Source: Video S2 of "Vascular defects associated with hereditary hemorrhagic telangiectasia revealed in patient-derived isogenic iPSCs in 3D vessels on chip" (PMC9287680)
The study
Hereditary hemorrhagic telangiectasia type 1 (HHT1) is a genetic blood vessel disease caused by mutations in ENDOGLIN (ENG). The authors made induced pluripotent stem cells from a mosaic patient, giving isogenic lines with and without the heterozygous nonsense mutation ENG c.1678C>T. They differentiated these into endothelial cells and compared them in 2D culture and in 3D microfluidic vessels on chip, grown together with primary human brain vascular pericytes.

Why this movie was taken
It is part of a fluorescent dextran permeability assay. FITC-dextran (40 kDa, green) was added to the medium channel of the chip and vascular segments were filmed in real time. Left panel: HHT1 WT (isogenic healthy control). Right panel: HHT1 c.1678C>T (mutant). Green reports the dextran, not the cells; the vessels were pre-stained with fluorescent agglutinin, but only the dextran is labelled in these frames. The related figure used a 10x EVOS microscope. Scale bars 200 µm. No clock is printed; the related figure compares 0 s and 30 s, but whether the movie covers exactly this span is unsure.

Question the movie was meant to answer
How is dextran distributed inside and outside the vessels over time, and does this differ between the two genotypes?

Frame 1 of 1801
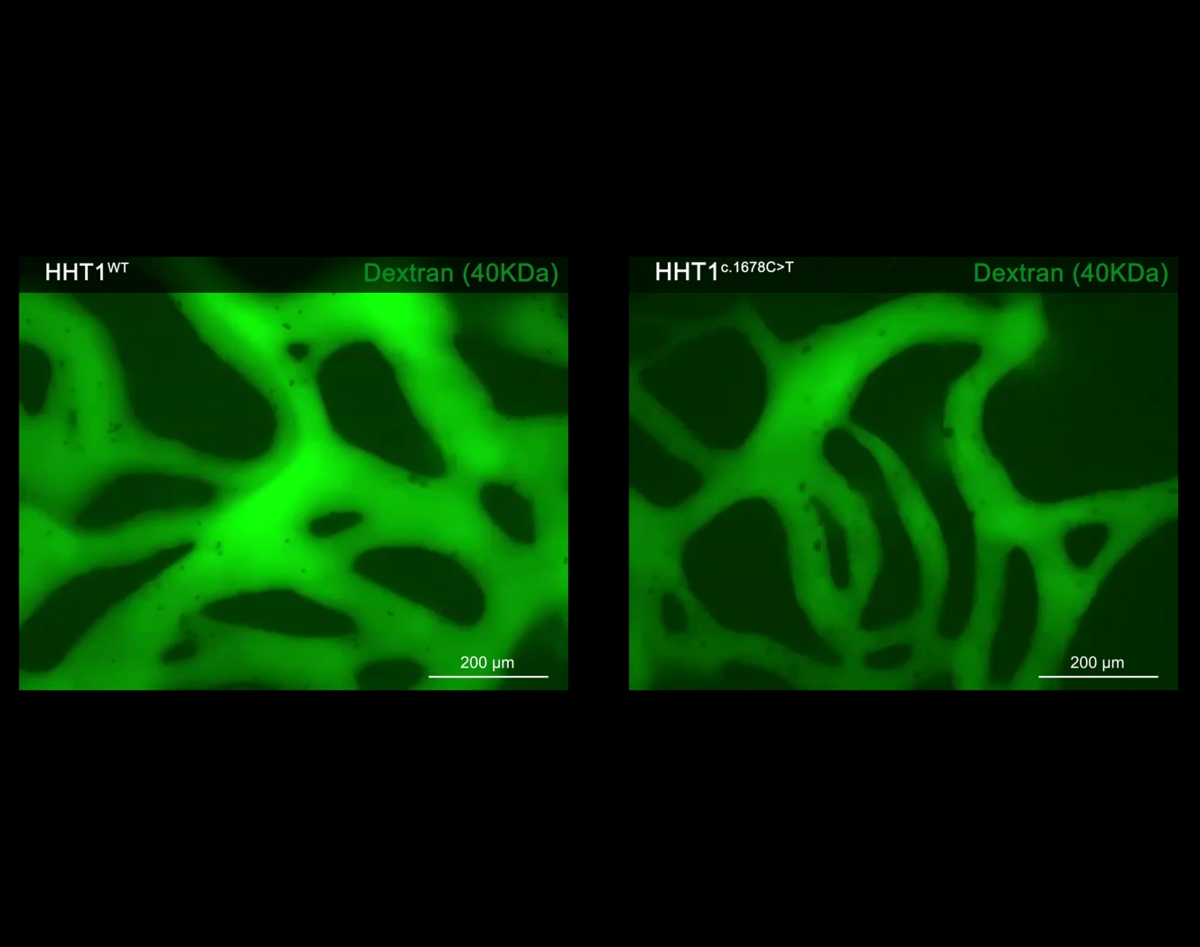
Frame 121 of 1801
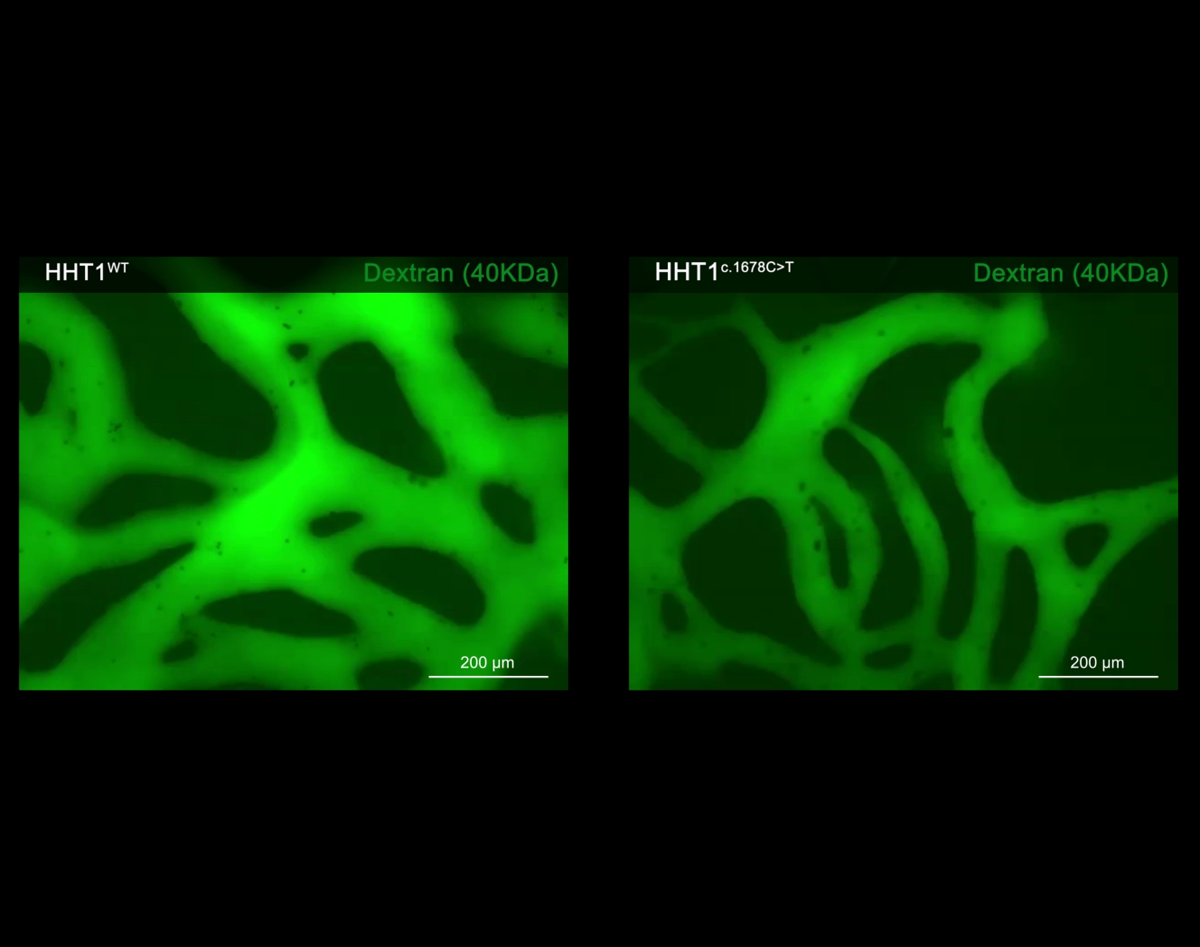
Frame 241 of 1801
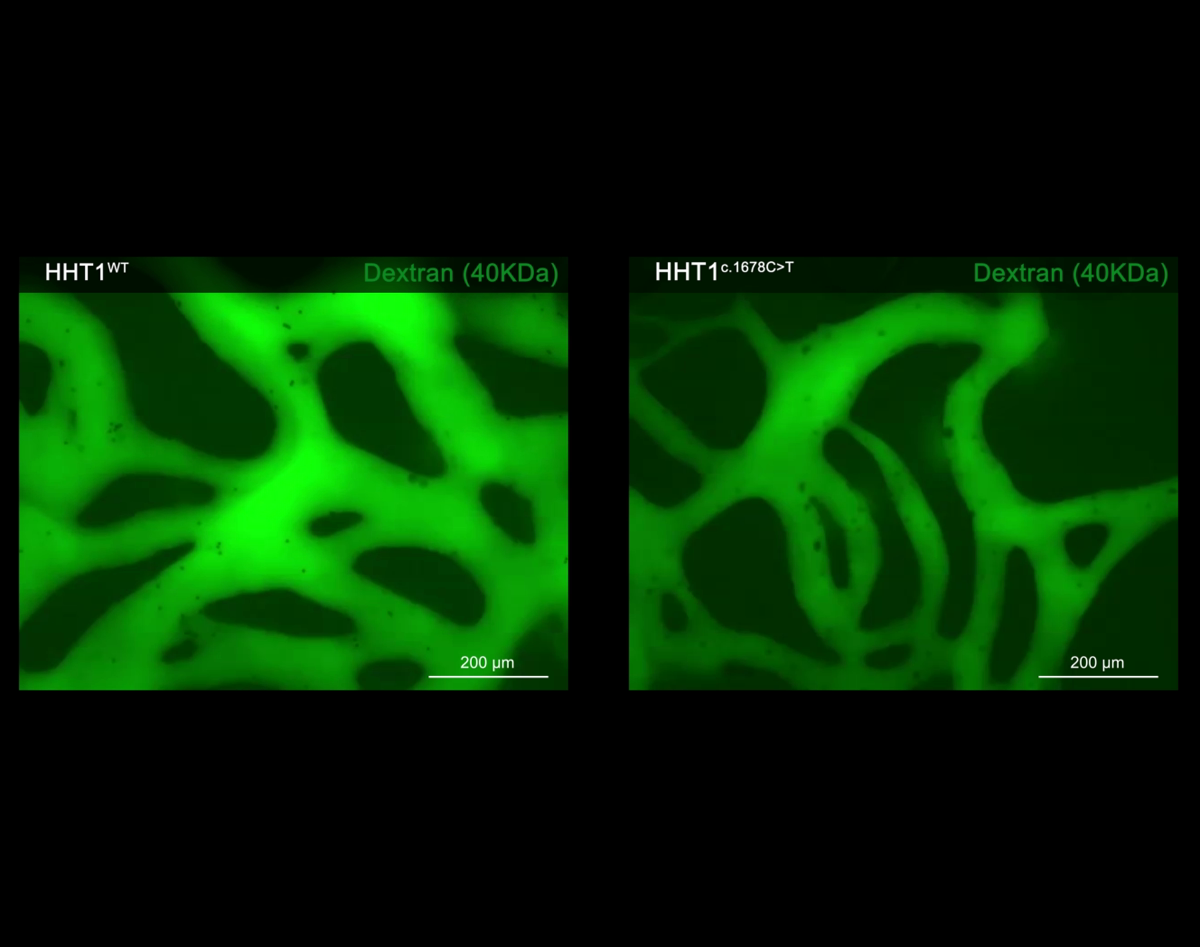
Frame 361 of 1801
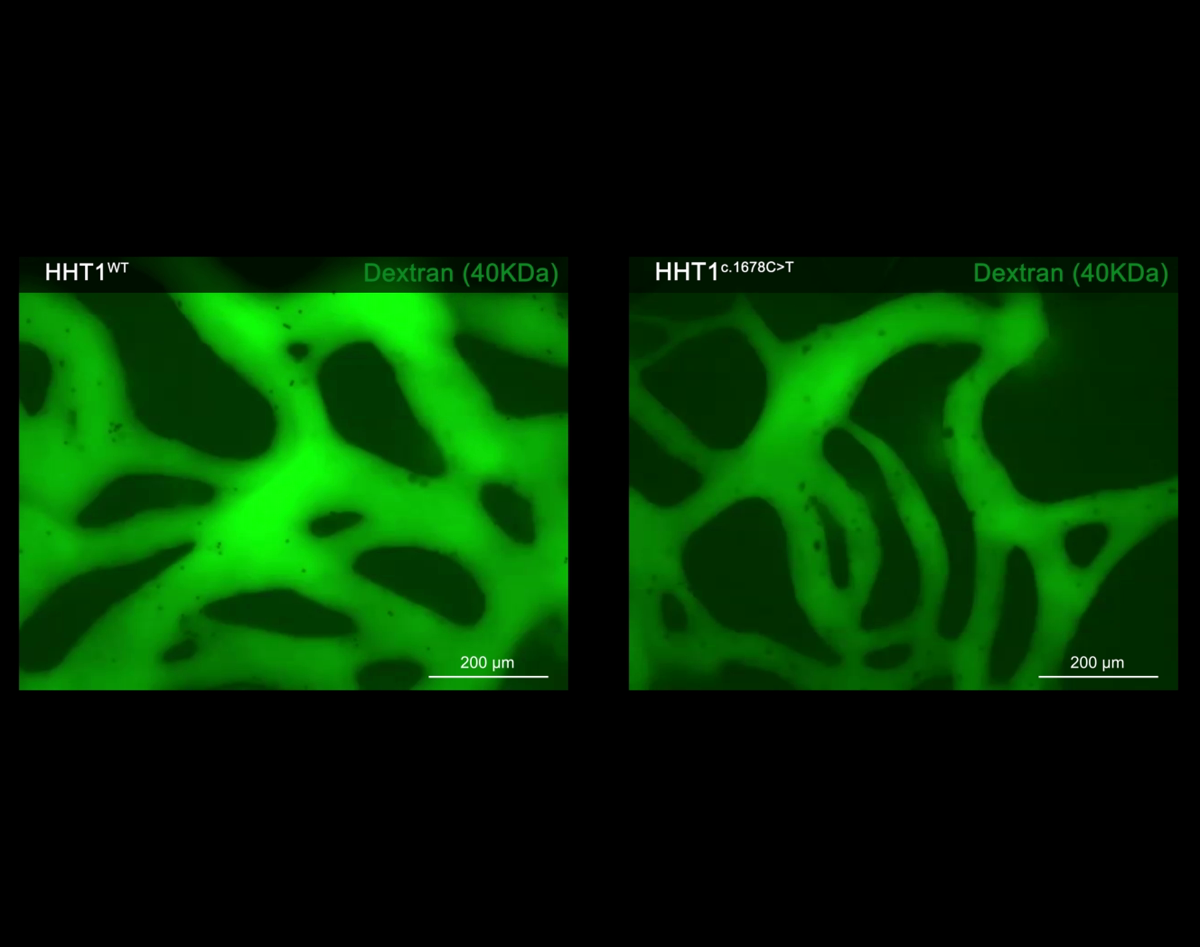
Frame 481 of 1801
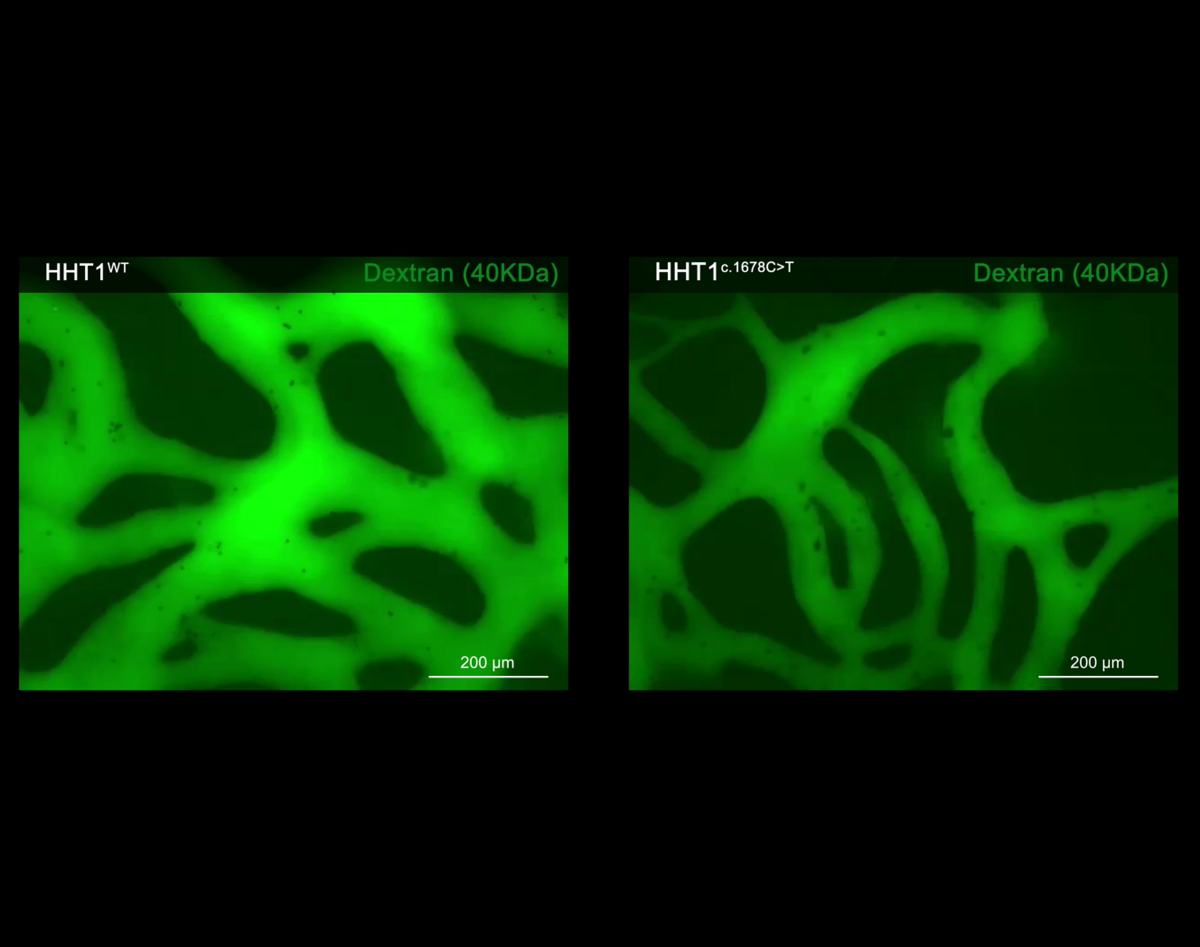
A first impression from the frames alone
Focal, one-sided dextran halo grows in the mutant while the adjacent lumen is level and then dims. Frames: the halo rises from about a quarter to nearly half of lumen signal (notes) and spreads outward along one wall only. The opposite wall borders dark matrix, and the small enclosed loops stay dark. Knowledge: scattered lumen light should follow the lumen. Inference: tracer escapes through a few open endothelial contacts, not through a uniformly looser barrier. This would mean reduced endoglin, if it is involved, acts as a focal defect, as HHT lesions do. The genotype link is untested with one field.

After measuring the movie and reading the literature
Patchy dye leak beside a mutant vessel
In a lab-grown vessel carrying a hereditary bleeding-disorder mutation, a patch of fluorescent tracer outside one wall grows brighter during the recording; the authors already marked this patch as leakage, and two gaps in the healthy control also brighten at one end.

What could not be tested comes first. There is one field per genotype, one focal plane and no other dextran movie, so neither a link to the mutation nor the depth of the halo can be settled here.

The halo is real. Beside the left wall of the mutant's descending branch, signal outside the vessel rises from 66 to 81 grey levels while the lumen beside it stays near 161 and then falls to 148. Matrix across the vessel stays at 49 and that further down the same wall near 50. Drift and codec steps do not explain it, nor does a moderate display gamma. Light spilling from the lumen should follow the lumen; here the two move oppositely (r = -0.74).

The best explanation is dextran escaping locally into the gel, about 75%. Two results hold this back. Although the halo's half-width grows from 30 to 40 µm, the added signal does not move steadily away from the wall. A fixed-shape model also fits at least as closely as simple diffusion. An out-of-focus sprout filling with tracer therefore stays possible, and the halo was already present in the first frame.

The first reader's wider claim, a focal endoglin defect rather than a uniformly looser barrier, is not established. The mutant field has 3 brightening sites. The control field has at least 2: one gap tip goes from 62 to 83 and another from 67 to 85, well above the rest of the same gaps. These follow the brightening control lumen closely (r = 0.94 and 0.99), so glare is plausible, but they also rise faster than a fixed share of it. I therefore cannot say that focal brightening belongs to the mutant. An automated site count was biased and is not used as a comparison.

The source paper already reports the halo. Figure 4B shows this field at 0 and 30 s, with one of four leakage arrows on it and one on the top-right halo. Figure 4A shows haze beside several walls in another mutant field. The paper proposes weaker pericyte contact as the cause and shows fewer, more distant pericytes and reduced ZO1. Its coefficient averages all area outside the vessels, so it does not count sites.

What is left is a time course for a leak the authors had already marked. Whether mutant vessels have more leak sites or looser walls needs z-stacks and blind counts across replicate chips.

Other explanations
1. Out-of-focus vessel, sprout or blind branch filling above or below the gap (about 20%). For: fixed-shape profile fits well and the added signal does not march outward; gel 250 µm high. Against: no tubular outline, diffuse wall-anchored edge. Needs a z-stack.
2. Scattered or blurred lumen light: under 5% for the growth in the mutant, as halo and lumen move oppositely; may supply part of the static halo.
3. Codec or drift: under 2%.
4. Culture damage or an unsealed vessel end unrelated to the mutation: cannot be weighed with one field.
5. Control gap tips: they track the brightening lumen (r = 0.94 and 0.99), so glare is plausible; yet the tip-to-lumen ratio also rises (0.11 to 0.24 and 0.12 to 0.21), more than a fixed share of lumen light gives if the display is linear. Leak or glare is unresolved.

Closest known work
PMC9287680 (source, opened by search terms): same halo arrowed as leakage. Left as new: only the time course against the lumen, and the note that control gap tips brighten; neither changes the biology.
PMC11213165 (opened by search terms): HHT-on-a-chip, ALK1 knockdown, dextran for perfusion and shunts; cites the source for permeable, fragile vessels; no leak-site analysis in the passages returned.
PMC11252484 (opened by search terms): similar chip and dextran assay with astrocytes; permeability coefficient only in the passages returned.
PMC3131402 (opened by search terms): engineered capillaries; its reference list includes openings between defective endothelial cells as the cause of tumour vessel leakiness.
PMC7694477 (not opened, abstract): focal HHT lesions and second hit. PMC4805714 (not opened, abstract): endoglin in endothelial-mural adhesion.

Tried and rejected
Automated wall-walk count of leak sites in both panels: recovered the known mutant halos but also many control segments; biased by thin gaps, the brightening and partly saturated control lumen (2% to 5%) and the dimming mutant lumen, so not used to compare genotypes. Diffusion fit: does not beat a fixed-shape model and gave too high a background. Outward movement of added signal: not shown. Bead movie: cannot test dextran leak. Searches for leak-site counts in chip networks: no direct match.

